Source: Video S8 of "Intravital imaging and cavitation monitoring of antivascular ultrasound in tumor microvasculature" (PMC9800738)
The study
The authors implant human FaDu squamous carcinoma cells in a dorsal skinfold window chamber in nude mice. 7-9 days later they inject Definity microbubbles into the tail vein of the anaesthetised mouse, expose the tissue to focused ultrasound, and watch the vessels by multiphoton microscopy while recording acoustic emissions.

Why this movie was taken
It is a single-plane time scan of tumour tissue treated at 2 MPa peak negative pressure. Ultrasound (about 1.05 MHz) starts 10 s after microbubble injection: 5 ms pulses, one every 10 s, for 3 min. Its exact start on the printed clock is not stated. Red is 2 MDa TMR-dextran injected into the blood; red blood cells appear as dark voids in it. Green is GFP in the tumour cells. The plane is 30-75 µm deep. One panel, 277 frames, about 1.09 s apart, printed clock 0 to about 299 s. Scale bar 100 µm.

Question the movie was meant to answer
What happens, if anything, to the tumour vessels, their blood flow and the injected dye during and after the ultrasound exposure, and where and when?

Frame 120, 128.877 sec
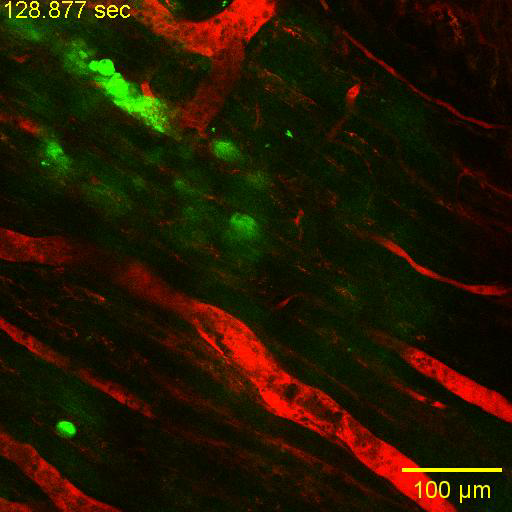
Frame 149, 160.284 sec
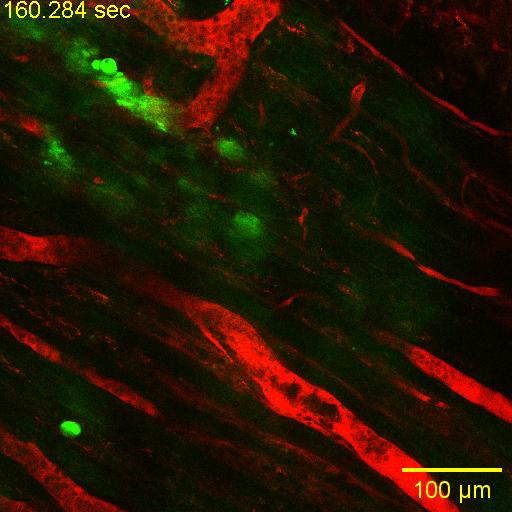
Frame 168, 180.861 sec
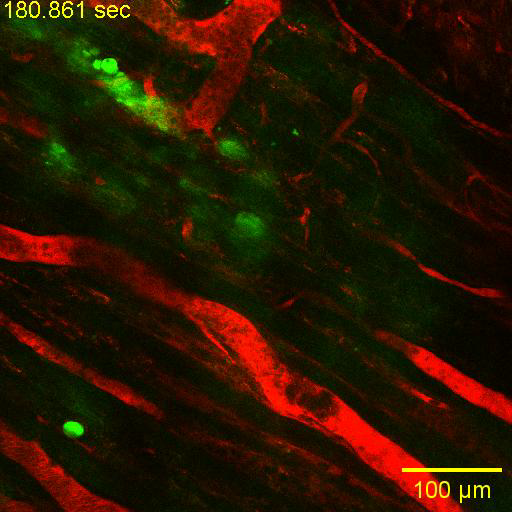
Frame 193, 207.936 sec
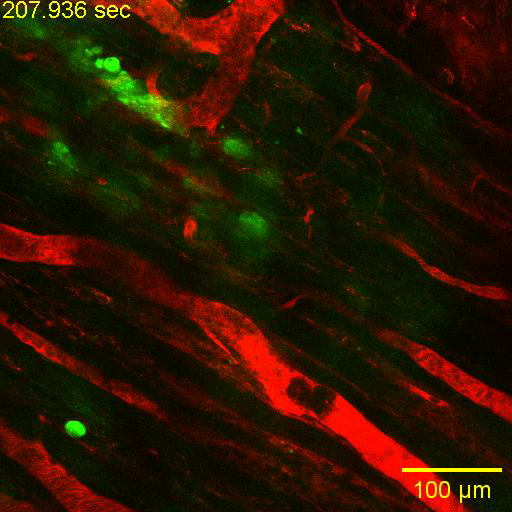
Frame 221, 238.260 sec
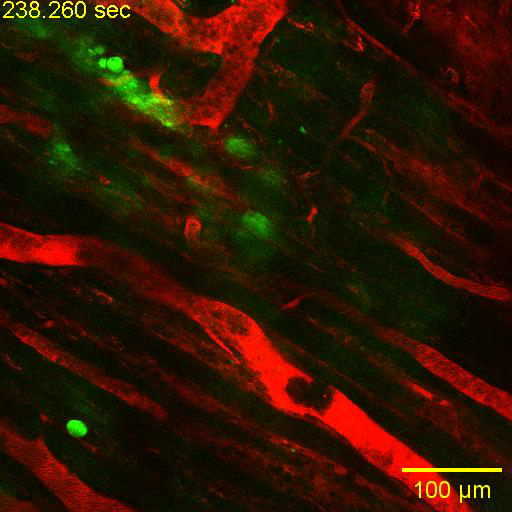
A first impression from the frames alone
Mottled blood condenses into a fixed, sharply bounded plug while nearby flow returns. Seen: fine mottling coarsens into patches, then two rounded lobes, then one dark mass by 238 s. It stays put while blood moves on both sides and the path past it narrows. It sits some tens of µm from the second leak focus. Inference: wall damage plus near-stasis probably nucleated a red-cell and platelet clot that contracts as it matures. Forming and compacting over about two minutes, beside cell-poor plasma, gives a direct record of how local thrombosis can outlast network recovery.

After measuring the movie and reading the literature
A clot forms beside an ultrasound vessel leak
In one tumour vessel treated with ultrasound and microbubbles, slow patchy blood next to a leak gathers over one to two minutes into a fixed dark clot that partly blocks the vessel, and the authors themselves show and label this clot.

The dark plug is real, and it is a clot the authors already published. What it is made of cannot be tested here: there is no platelet, fibrin or reflectance image.

In 1 vessel, dye leaks at a bend at about 15 s and the vessel is suddenly distorted at about 25 s. By about 103-117 s the blood just beyond is patchy. Two dark lobes hold their places, by eye, until they join between 180 and 199 s, depending on threshold. The core then darkens from 88 at 179 s to 34 at 299 s against a background of 16-18, while its centre moves about 3 µm. The tissue plane is steady over this time, so focus is not the cause. A shift at 105 s makes earlier areas unsafe.

Two points went against the first reader. The plug does not lastingly shrink at any of four thresholds, and it grows at the strictest two, so contraction is not supported; what is seen is filling of plasma gaps. Flow also did not return while it consolidated. From about 182 to 238 s the downstream blood is saturated, cell-poor and apparently still; red cells return from about 238-244 s and the plug stays. The lower path narrows only from 17.5 to 14-15 µm; the larger change is that the plug closes against the upper wall between 208 and 238 s.

The best explanation is a clot in slow blood near an injured wall, about 85% likely. Injury as cause, and platelets or fibrin as glue, are inferred. The main rival is reversible red-cell clumping helped by the injected dextran, as shown for Dextran 500 in venules. Staying put through about one minute of returning flow argues against it, but that test is short. Gas is unlikely, not excluded.

Comparable fixed dark masses appear in 2 of 5 other movies, Videos 3 and 4 at 2 MPa. I could not find one in Videos 2 and 6 at 3 MPa, although Video 2 is captioned as having a clot, nor in Video 7 at 1 MPa.

Figure 2F shows this plug at 0, 114 and 240 s, and the Video S8 caption describes red cells aggregating into a large clot after focal disruption. The text calls such clots uncommon and near disruptions. Clots after microbubble activation are also reported in chick vessels. Only timing detail from one vessel is left, so interest is low.

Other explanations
1. Reversible red-cell aggregation in stagnant, dextran-rich plasma without true thrombus, about 10%. FOR: Dextran 500 aggregates red cells at low shear in rat venules (PMC4605724); 2 MDa dextran was injected here; downstream stood still while the plug darkened. AGAINST: no dispersal in about one minute of returning flow. A minute is a short test.
2. Gas, about 3%. FOR: rounded dark lobes after microbubbles. AGAINST: it began as cell-textured patches with plasma between, which faded slowly. No reflectance, so not excluded.
3. Focus shift or wall fold, about 2%. FOR: shift at 105 s. AGAINST: stable tissue plane after 182 s while the core darkens.
4. Platelet-rich versus red-cell-rich clot: cannot be separated; both exclude the dye.

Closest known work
Nearest: PMC9800738 (source, opened): same vessel, same clot, same reading. Left over: only timing detail from one vessel.
PMC10945333 (opened, passages): chick membrane; clots as static dark regions after microbubble activation, at the disruption site in one example; different model and imaging.
PMC10405856 (opened, passages): review; endothelial damage, platelet aggregation, thrombosis, anti-CD41 reduces shutdown. Supplies the inferred mechanism.
PMC4605724 (opened, passages): Dextran 500 and red-cell aggregation in venules; supports the rival.
PMC8913794 (opened, passages): labelled laser-injury vein thrombi over minutes; different injury, has the labels missing here.

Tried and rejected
Contraction: rejected, no lasting area loss at 4 thresholds, growth at the two strictest. A single joining time of 180-182 s: widened to 180-199 s, threshold dependent. Focus drift for late darkening: rejected. Automatic tracking of the right lobe before 180 s: failed, caught the vessel edge. Folding green-channel change at 10 s: no usable pulse timing. Stasis test downstream is weakened by saturation. Clot of Video 2: not found on zoom. Gas could not be tested. One failed registration run, redone.

